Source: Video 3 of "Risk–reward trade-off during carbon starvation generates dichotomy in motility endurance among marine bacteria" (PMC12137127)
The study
The authors grow marine bacterial isolates in rich marine broth, wash them into a medium without carbon, and use video microscopy and cell tracking over about 2 days to measure how cells move.

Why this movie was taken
It is an example of tracked cells of Vibrio splendidus strain FF-500 after 23 h of starvation; companion movies show the same strain in rich medium and another Vibrio species. Unlabelled live cells are filmed by phase contrast with a 20x objective, mid-plane in a 1 mm deep chamber. Single panel, about 0.65 x 0.65 mm, 25 frames per second, shown in real time, about 30 s. No scale bar or clock is visible. Cells are small spots on grey; the numbers appear to be track identities given by the software, and the colours seem to mark individual tracks (not explained in the caption). Any overall drift was left in the video and subtracted only before analysis. In the analysis, cells averaging below 12 µm/s count as non-motile.

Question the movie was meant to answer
How do cells of this strain move, if at all, after about a day without carbon?

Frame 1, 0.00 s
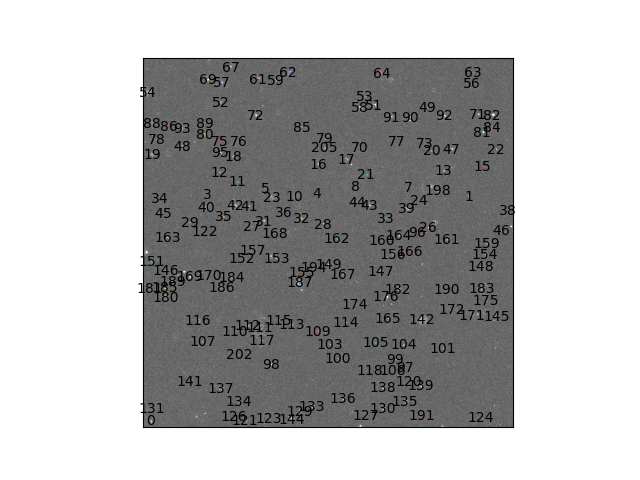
The system is a population of single *Vibrio splendidus* cells suspended in seawater-like medium with no carbon source for 23 h. Vibrios typically swim with a sheathed polar flagellum turned by a sodium-driven motor. In related species the cell runs forward, backs up when the motor reverses, then flicks to a new heading, and chemotaxis adjusts the timing of reversals. Swimming lets a marine cell find scarce nutrient patches, but a starved cell must pay for it from internal reserves and whatever ion gradient it can maintain. It could keep swimming, slow down, or stop, and the population could split between these. The movie tests which.

At this moment the cells are dispersed through the open liquid as small separate spots, with well over a hundred track numbers across the field and no obvious large aggregates. Because the focal plane lies about half a millimetre from either wall, surface attachment should not be what holds any cell still. Flagella are not resolved, and one frame cannot show who is swimming. A cell moving at tens of µm/s would cover much of the field within 30 s, whereas an unpowered cell should only jiggle by a few micrometres, apart from any shared drift.

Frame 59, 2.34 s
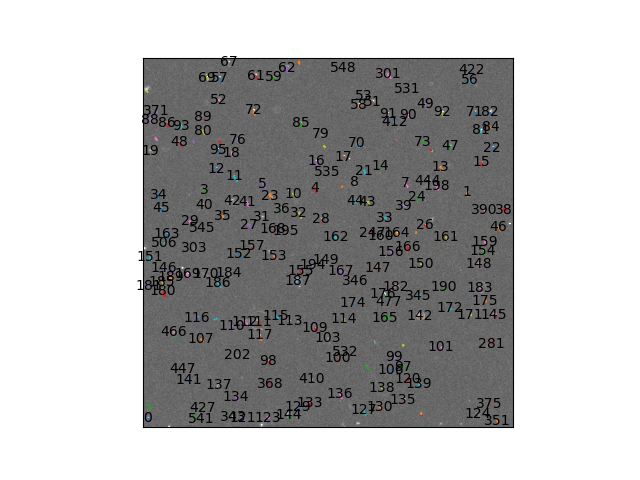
Most of these starved cells show no sign of propelling themselves. Cells such as 12, 72, 98 and 107, far apart in the field, have all shifted together by roughly 5 to 10 µm in 2.3 s, keeping their arrangement. That is a shared drift of a few µm/s, as expected if liquid carries them passively. Their tracks remain dots or very short marks, whereas a cell swimming at 30 µm/s would have covered about 70 µm; no path that long is evident.

Flagellar rotation has therefore probably stopped or become too weak to drive these cells, which would save energy. The movie cannot tell a shut-down motor from a lost flagellum, a depleted ion gradient or a dead cell.

Track numbers have risen from about 200 to above 540 while some early ones vanished. Cells slipping in and out of focus, or false detections, could explain this, but a few fast swimmers with broken tracks are not excluded.

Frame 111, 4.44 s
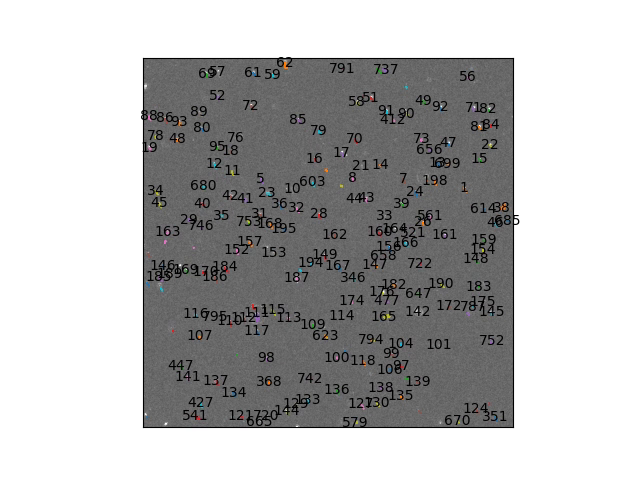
Another 2.1 s passes and the starved cells still show no sign of swimming. Widely separated cells such as 12, 72, 98 and 1 move together by roughly 5 to 10 µm, a few µm/s as before and under the 12 µm/s cutoff even with drift included. They keep their spacing, so the liquid is probably carrying them. None makes a visible run, reversal or flick.

The rising track numbers now look mostly like the same idle cells being renumbered: 680 appears where drift would have carried cell 3, and 746, 742 and 752 sit close to the former 545, 410 and 281. That weakens the earlier idea of fast swimmers with broken tracks, though a few brief detections remain unassigned.

The behaviour fits propulsion being off across nearly the whole visible population rather than pausing, since swimming vibrios' reversals and flicks usually last well under a second. Whether the cells have shut down their motors or lack the ion gradient to turn them remains unresolved.

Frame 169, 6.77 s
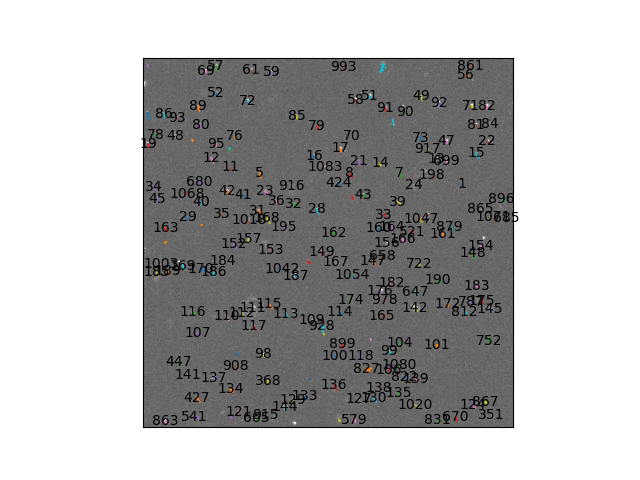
Nearly all of these starved cells remain passengers in the liquid, now for almost 7 s. Cells 72, 98, 107 and 190, far apart, all shift by about 6 to 10 µm in 2.3 s in the same general direction, broadly keeping their spacing. Seven seconds without independent headings makes a synchronised pause an unlikely explanation. Thrust too weak to show above the drift is still possible, but at a few µm/s so small a cell would probably take up little more food than molecular diffusion already brings it.

Renumbering again explains much of the apparent turnover: 346 becomes 935 and then 1054 almost in place, and 477 becomes 859 and then 978. Two short streaks appear near the top, roughly 20 to 25 µm long. They could be linking errors or a few cells with residual propulsion, so complete arrest of every cell is not proven. Neither is followed into a clear run. The cause of the lost propulsion remains open.

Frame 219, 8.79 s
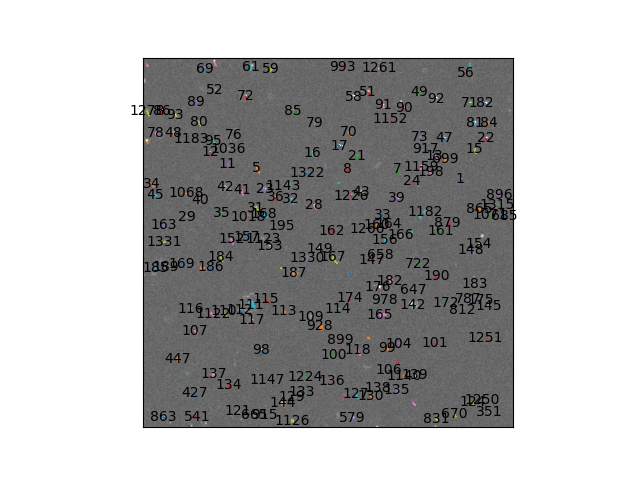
The starved cells are still carried by the liquid, with no run, reversal or flick in these 2 s. Cells 1, 12, 72, 98 and 190 each shift about 7 to 10 µm in nearly the same direction, a drift of roughly 4 to 5 µm/s. Because the surrounding water moves with them, this drift gives each cell little fresh water to sample, so it would depend mainly on diffusion to bring nutrients.

The two streaks I had flagged as possible residual propulsion now look like tracking noise. Detections 1261 and 1152 sit close to where those streaks were, and the marks stay local instead of extending into runs. Similar short-lived marks appear by cells 111 and 106, where faint, probably out-of-focus objects would make the detected position wander.

That strengthens the case for lost propulsion across nearly all visible cells. Whether they have shut down their motors, lost flagella or run short of sodium motive force remains open.

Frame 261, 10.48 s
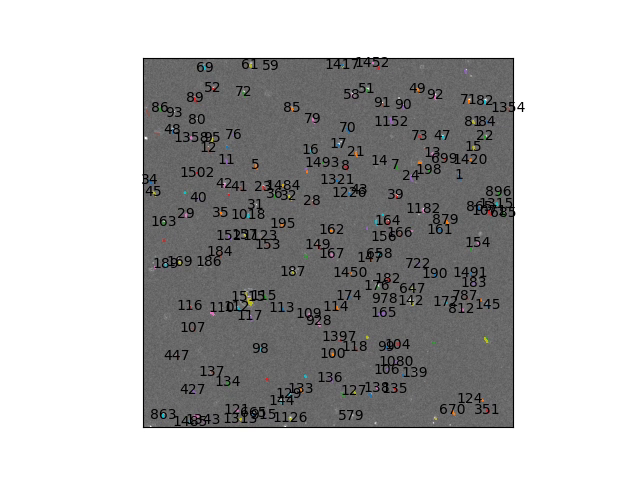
The starved cells remain passive past 10 s, and no run, reversal or flick appears. Cells 1, 12, 72, 107 and 190 move about 5 to 9 µm together in 1.7 s, while 98 and 100 move only about 3 µm and 162 about 1 to 2 µm. Part of this unevenness has been building since the start: cells 100 and 162 have covered only about 13 and 18 µm in all, along the shared heading, against 40 to 50 µm for cells 1, 12 and 72. At this size, diffusion alone should move a cell only a few micrometres in that time, so the gap is real. Different flow at different depths is the likeliest cause; weak thrust in some cells is possible, but it should spread their headings. Even the largest shifts, drift included, stay near 5 µm/s, well under the cutoff.

Many original tracks persist, so these same individuals have probably gone without sustained swimming for the whole 10 s.

Short marks of about 10 µm or somewhat more flare near cells 106 and 165 and where 1251 became 1410, without lengthening into runs. Faint, defocused cells fit best, though a feebly wriggling cell is not excluded. The cause of the lost propulsion remains open.

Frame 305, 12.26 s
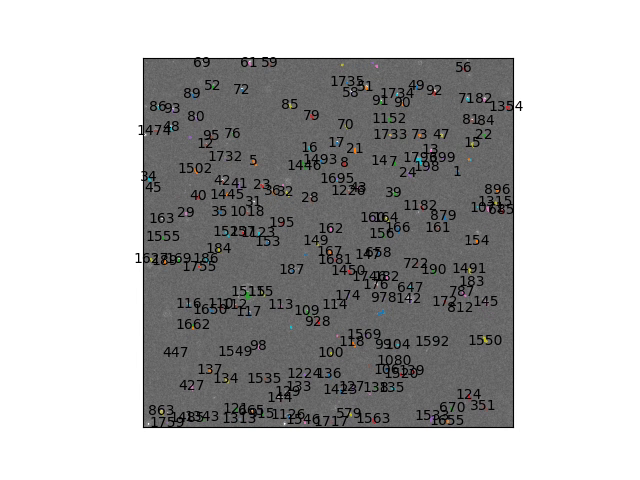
The starved cells stay unpropelled through another 1.8 s. Cell 98, which had lagged the drift in the last interval, now shifts about 5 to 6 µm, close to 1, 72 and 190, as expected if Brownian motion or position error makes a cell lag once and catch up later. Cells 100 and 162 do not catch up: each moves only about 3 µm, and in 12 s they have covered about 16 and 21 µm while cells 1, 5, 12 and 72 have covered about 50 µm. Their lag keeps to the drift line, so slower liquid at their depth fits better than swimming. Even the largest shift, about 7 to 8 µm, averages little over 4 µm/s with drift included.

Cells 107 and 11 probably persist as 1662 and 1732, which appear almost in place after gaps in detection. The marks at 1515 surround a broad, ring-like halo, supporting a defocused object whose detected position wanders, though its identity is unclear. Another short mark near the former 165 stays local.

No run, reversal or flick is evident, so sustained swimming has not resumed in the cells that can be followed. Whether they could restart on receiving carbon is untested here.

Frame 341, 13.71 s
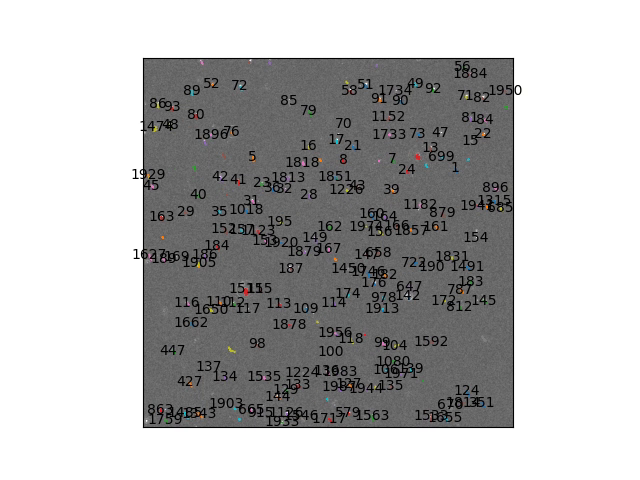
The starved cells still drift without swimming, and no run, reversal or flick appears in this 1.5 s. Cells 1, 5 and 72 shift about 6 to 7 µm and 190 about 5 µm in nearly the same direction, around 4 to 5 µm/s, while 98 and 162 move about 3 to 4 µm and 100 only 2 to 3 µm. Cells 100 and 162 have now lagged throughout, and thrust would have to oppose the drift steadily to hold them back. A different depth in the flow explains this more simply.

The mark beside cell 98, up to about 20 µm long, stays where 1549 was repeatedly lost and found, so it probably reflects unstable detection. The object at 1515 still shows as a broad patch within its halo. It could be a loose clump of cells or debris as well as one defocused cell, so clumping cannot be ruled out there.

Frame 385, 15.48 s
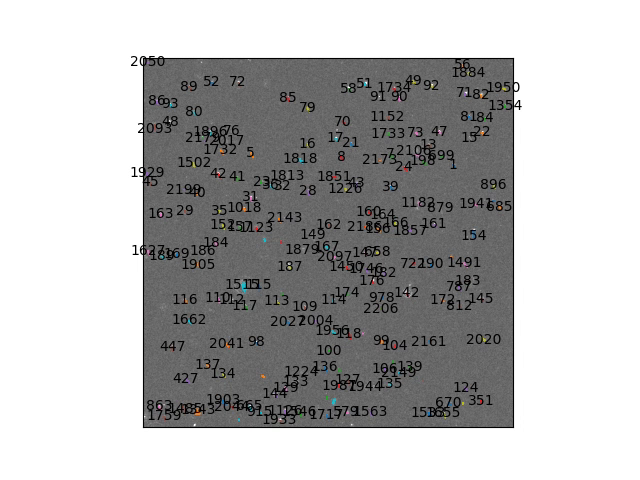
The starved cells are still carried without visible swimming, now past 15 s. Cells 1, 5, 72 and 190 move about 7 to 8 µm together in 1.8 s, just over 4 µm/s with drift included. Cells 98, 100 and 162 move about 3 to 5 µm. Added up since the start, cell 100 has gone about 22 µm, 162 about 29 µm and 98 about 48 µm, against 60 to 70 µm for 1, 5 and 72. Position error cannot accumulate like this, so these cells probably lie in slower liquid. They follow the same heading as the rest, whereas thrust should send cells different ways.

The mark beside cell 98 is gone, and 2041 appears nearby, so the detection was probably renumbered rather than swimming away. Likewise, 2161 and 2206 replace 1592 and 1913 almost in place.

The patch at 1515 shifts in the drift direction with nearby cells, so it is probably suspended in the liquid, but whether it is a clump, debris or a defocused cell remains unclear. Nothing here separates motor shutdown from energy depletion or flagellar loss.

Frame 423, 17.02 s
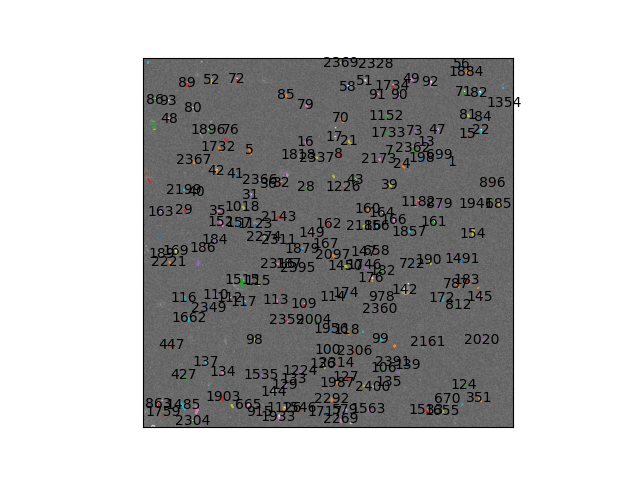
The starved cells remain passengers in the liquid past 17 s, with no run, reversal or flick. Cells 1, 5, 72 and 190 shift about 4 to 7 µm together in 1.5 s, roughly 4 µm/s with drift included, while 98 moves about 5 µm and 100 and 162 only about 2 µm.

Cells 100 and 162 have been slow since the start, averaging a little under 2 µm/s. Slower local flow fits best. Weak thrust would have to keep pointing against the drift, although Brownian rotation should turn so small a cell within seconds to tens of seconds. Either way, the shortfall from the fastest-drifting cells is only about 2 to 3 µm/s.

The detections at 2027 and 2206 persist almost in place as 2359 and 2360, so renumbering still mimics turnover. The object at 1515 moves with the drift, which supports passive suspension. The cause of lost propulsion stays open.

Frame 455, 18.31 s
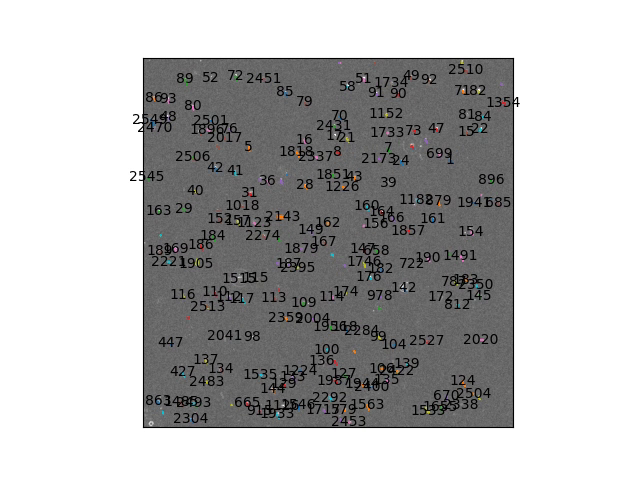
The starved cells are still carried without evident swimming past 18 s. Cells 1, 5 and 72 drift about 5 to 6 µm together in 1.3 s, roughly 4 µm/s, and 98 keeps pace.

Cell 100 shifts only about 1 to 2 µm, although 99, 136 and 127, near it in the image, drift about 4 to 6 µm. Neighbours in the image may lie at different depths, and liquid that circulates slowly, for example by convection, can change speed with depth even near mid-plane, so slower flow probably still explains the lag. Cell 104 is slower again, with only about 17 µm covered in 18 s. Feeble residual thrust is not excluded, but it would be only a few µm/s.

Detections 104 and 2041 return under the same numbers after gaps, so a vanished label need not mean a cell swam away. Faint ring-like halos near the lost tracks 13 and 198 could be defocused cells or a second loose clump. None makes a run, so the population's arrest holds, its cause unresolved.

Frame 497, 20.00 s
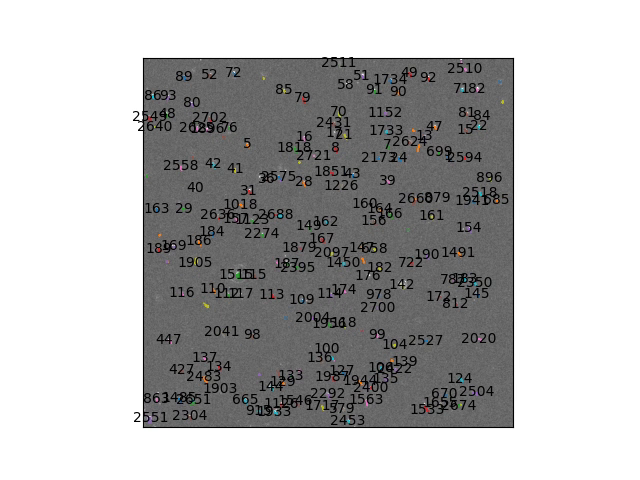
The starved cells remain unpropelled at 20 s and are still being carried by the liquid. Cells 5, 72 and 190 shift about 6 to 7 µm together in 1.7 s, near 4 µm/s with drift included, and 98, 99 and 162 move roughly 4 to 5 µm. No run, reversal or flick is evident.

Cell 100 moves about 2 µm while neighbouring 136 drifts about 6 µm. It is not alone: in 20 s cell 100 has covered about 27 µm, 104 about 16 µm and 162 about 36 µm, against 80 to 85 µm for 1, 5 and 72. Several slow cells sharing the common heading look like a spread of flow speeds with depth. Weak swimming would have to nearly cancel the drift in each of them without turning, so I would not count their lag as residual thrust.

The short mark where 2513 was lost stays local, consistent with unstable detection. Track 13 returns among the ring-like halos, so something persists there, still either defocused cells or a loose clump. The cause of the arrest remains open.

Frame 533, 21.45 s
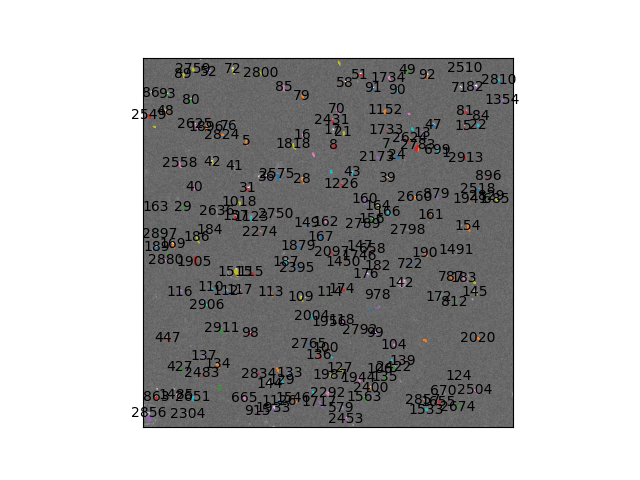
The starved cells are still carried by the liquid without visible propulsion past 21 s. Cells 5, 72, 98, 99 and 190, spread across the field, shift about 4 to 7 µm in much the same direction in 1.5 s, roughly 3 to 5 µm/s with drift included, and no run, reversal or flick appears.

Cell 100 again moves only about 2 µm, against about 5 µm for neighbouring 136, and 162 moves less than 1 to 2 µm. Both keep the low speeds they have had throughout, which suits slower liquid around them. A new detection, 2765, now sits right beside 100, so the software may begin to confuse nearby objects there, though this is a guess.

Detections 2750, 2906 and 2911 replace 2688, 2513 and 2041 almost in place, so these cells were renumbered rather than swimming away. The mark beside track 13 also stays local. Continued arrest across the cells that can be followed still does not reveal whether motors were shut down, de-energized or lost.

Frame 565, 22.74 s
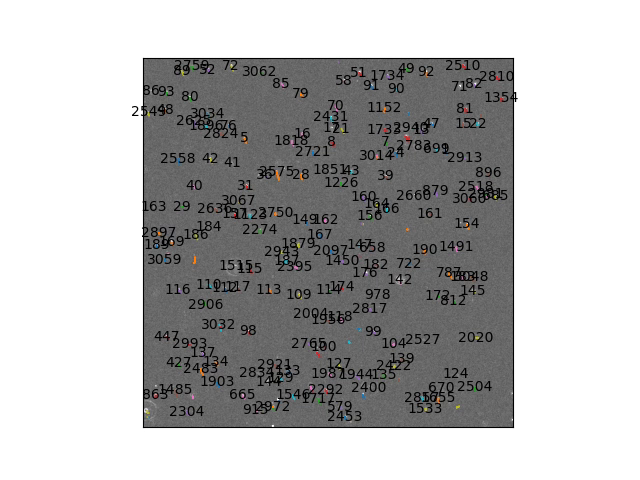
The starved cells remain passengers past 22 s: 5, 72, 98, 99 and 190 shift about 3 to 6 µm in broadly the same direction in 1.3 s, roughly 3 to 5 µm/s with drift included, and no run, reversal or flick appears. Cell 100 moves about 3 to 4 µm, similar to 99 in this short interval. It has still covered only about 32 µm since the start, about a third of the distance drifted by cells 5 and 72, so its slow carriage is not undone by one longer step.

Marks of about 10 to 20 µm appear at 1905, 2575 and 136. Tracks 1905 and 2575 drop out and return in place, so unstable detection fits better than swimming; 136 ends in a mark that also stays local. Likewise, 3032 and 3059 replace 2911 and 2880 almost in place.

A ring-like halo, resembling that at 1515, lies at the edge of the field near the lost detection 2856. It could be a defocused cell, a loose clump or debris. Nothing here separates motor shutdown from energy depletion or flagellar loss.

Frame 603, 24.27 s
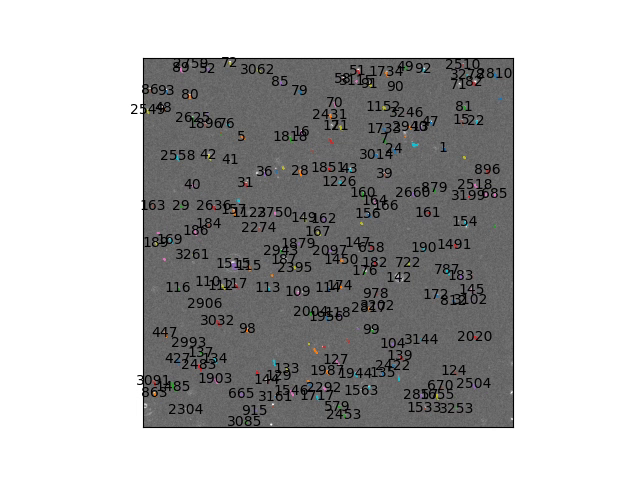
The starved cells are still carried by the liquid past 24 s, with no run, reversal or flick. Cells 1, 5, 98, 99 and 190 shift about 4 to 5 µm in broadly the same direction in 1.5 s, roughly 3 to 4 µm/s with drift included. Cell 162 moves about 3 µm along the same heading. It has covered about 42 µm since the start against about 100 µm for cells 1 and 5, so it still drifts at less than half their speed, probably in slower liquid.

Track 100 has ended. Beside it, 3081 replaces 136 intermittently almost in place before leaving a local mark of about 10 to 15 µm. Unstable detection fits, so neither track is evidence for residual swimming. Similarly, 3261 takes over near 1905, and 3144 sits almost where 2527 was.

The object at 1515 again moves with the drift, supporting passive suspension. Sustained arrest in the cells that can be followed is still compatible with motor shutdown, energy depletion, flagellar loss or death.

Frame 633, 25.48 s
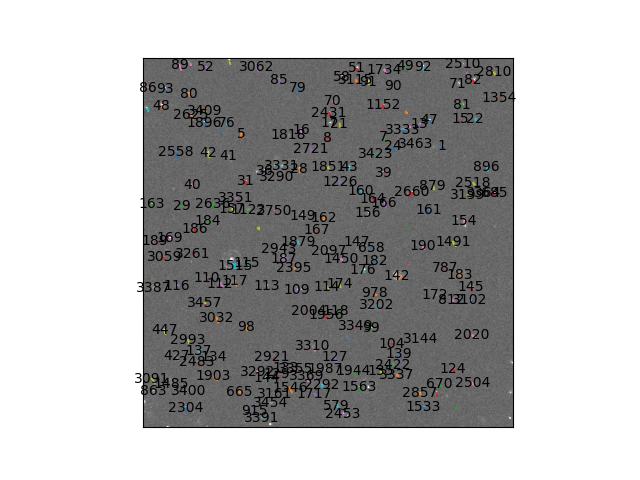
The starved cells remain passengers in the liquid past 25 s. Cells 1, 5, 98, 99 and 190 shift about 3 to 5 µm in broadly the same direction in 1.2 s, roughly 3 to 4 µm/s with drift included, and no run, reversal or flick appears. Cell 162 moves only about 2 µm, the same slow carriage it has shown throughout, along the common heading. Cell 72 has lost its label at the field edge, where the drift was taking it, so its loss need not mean it swam away.

Renumbering continues, with 2906 becoming 3312 and then 3457, and 3014 becoming 3423. A mark of about 10 µm near cell 24 stays local. Detection 1515 drops out, then shifts slightly against the drift while neighbouring 115 follows it. The tracker is probably moving between parts of that haloed object, so its track says little about propulsion. The cause of the arrest remains unresolved.

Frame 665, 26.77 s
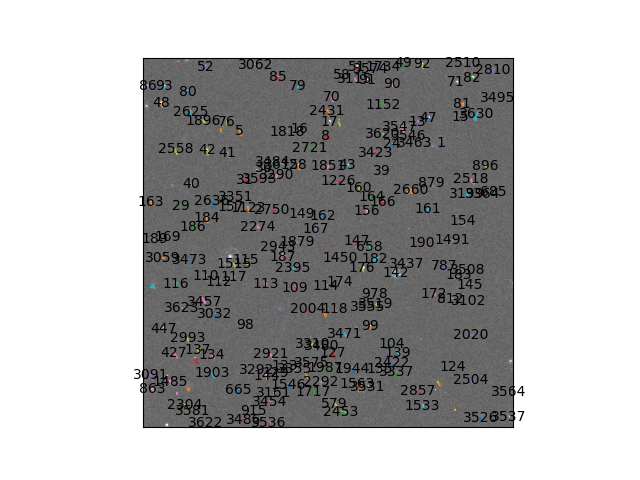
The starved cells remain passengers in the liquid past 26 s, with no evident run, reversal or flick. Cells 1, 5, 98, 99 and 190 shift about 4 to 6 µm in much the same direction in 1.3 s, roughly 3 to 5 µm/s with drift included and well below the cutoff. Cell 162 moves about 3 µm, still slower than most, as expected if it rides in slower liquid.

Detections 3495 and 3519 replace 1354 and 3202 almost in place. Marks of about 10 to 20 µm where 2483, 3387 and 1956 dropped out stay local, so unstable detection fits better than swimming, although feeble wriggling in those objects is not excluded.

Detections 1515 and 115 now both follow the drift, supporting passive suspension of the haloed object and an earlier detection jump within it. The cells' persistent lack of propulsion still does not reveal whether their motors are shut down, de-energized or lost.

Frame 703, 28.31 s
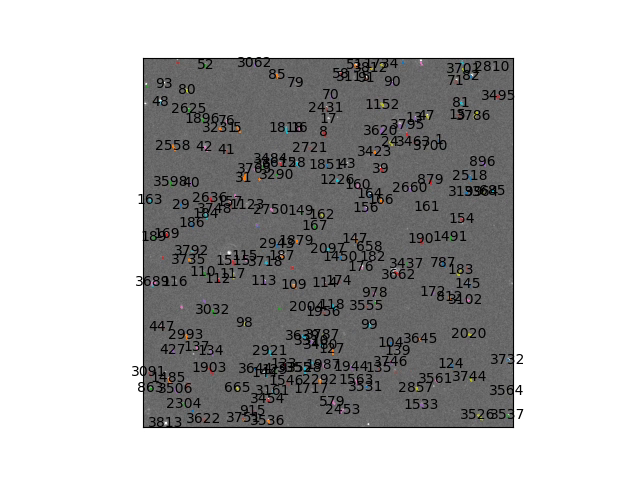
The starved cells are still being carried by the liquid past 28 s, with no run, reversal or flick. Cells 1 and 190 shift about 6 to 7 µm and 98 about 3 µm in broadly the same direction in 1.5 s, roughly 2 to 5 µm/s with drift included. Cells 99 and 162 move only about 2 to 3 µm. For 99 a short step can be Brownian motion or position error; 162 has been slow throughout, with about 50 µm covered against about 110 to 120 µm for cells 1 and 5.

Detection 3457 drops out, leaves a local mark of about 10 to 15 µm, returns nearby and is lost again, so unstable detection remains likelier than swimming. Detections 3735 and 3786 replace 3473 and 3630 almost in place.

The object at 1515, again drifting, shows a bright centre inside a ring, which favours a compact defocused cell or particle over the loose clump I had considered.

Low-numbered tracks persisting from the start imply sustained arrest in those individuals, but whether their motors are shut down, de-energized or lost remains unresolved.

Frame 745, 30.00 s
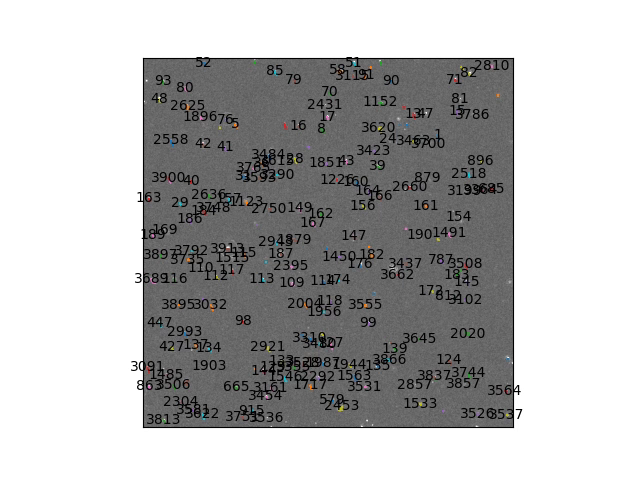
The starved cells end the movie as they began, passengers in the liquid, with no run, reversal or flick in these last 1.7 s. Cells 1, 5 and 190 shift about 5 to 9 µm in broadly the same direction and 98, 99 and 162 about 2 to 4 µm, so all stay near or below 5 µm/s with drift included. Over the whole 30 s, cells 1 and 5 have been carried about 120 to 125 µm and 162 about 52 µm along nearly the same heading, probably because the liquid moves at different speeds at different depths.

Detection 3598 drops out and 3900 replaces it almost in place, while 3506 vanishes, leaves a mark of roughly 20 to 25 µm and returns nearby; unstable detection still fits better than swimming. The bright centre of the haloed object now gets its own number, 3913, beside 1515, so 1515 was probably following a neighbouring spot or part of that object.

After about a day without carbon, nearly all followable cells therefore look non-motile, probably depending on diffusion and flow to meet nutrients. Flagellar staining, membrane-potential measurements or carbon re-addition would be needed to separate flagellar loss, energy depletion, reversible shutdown and death.

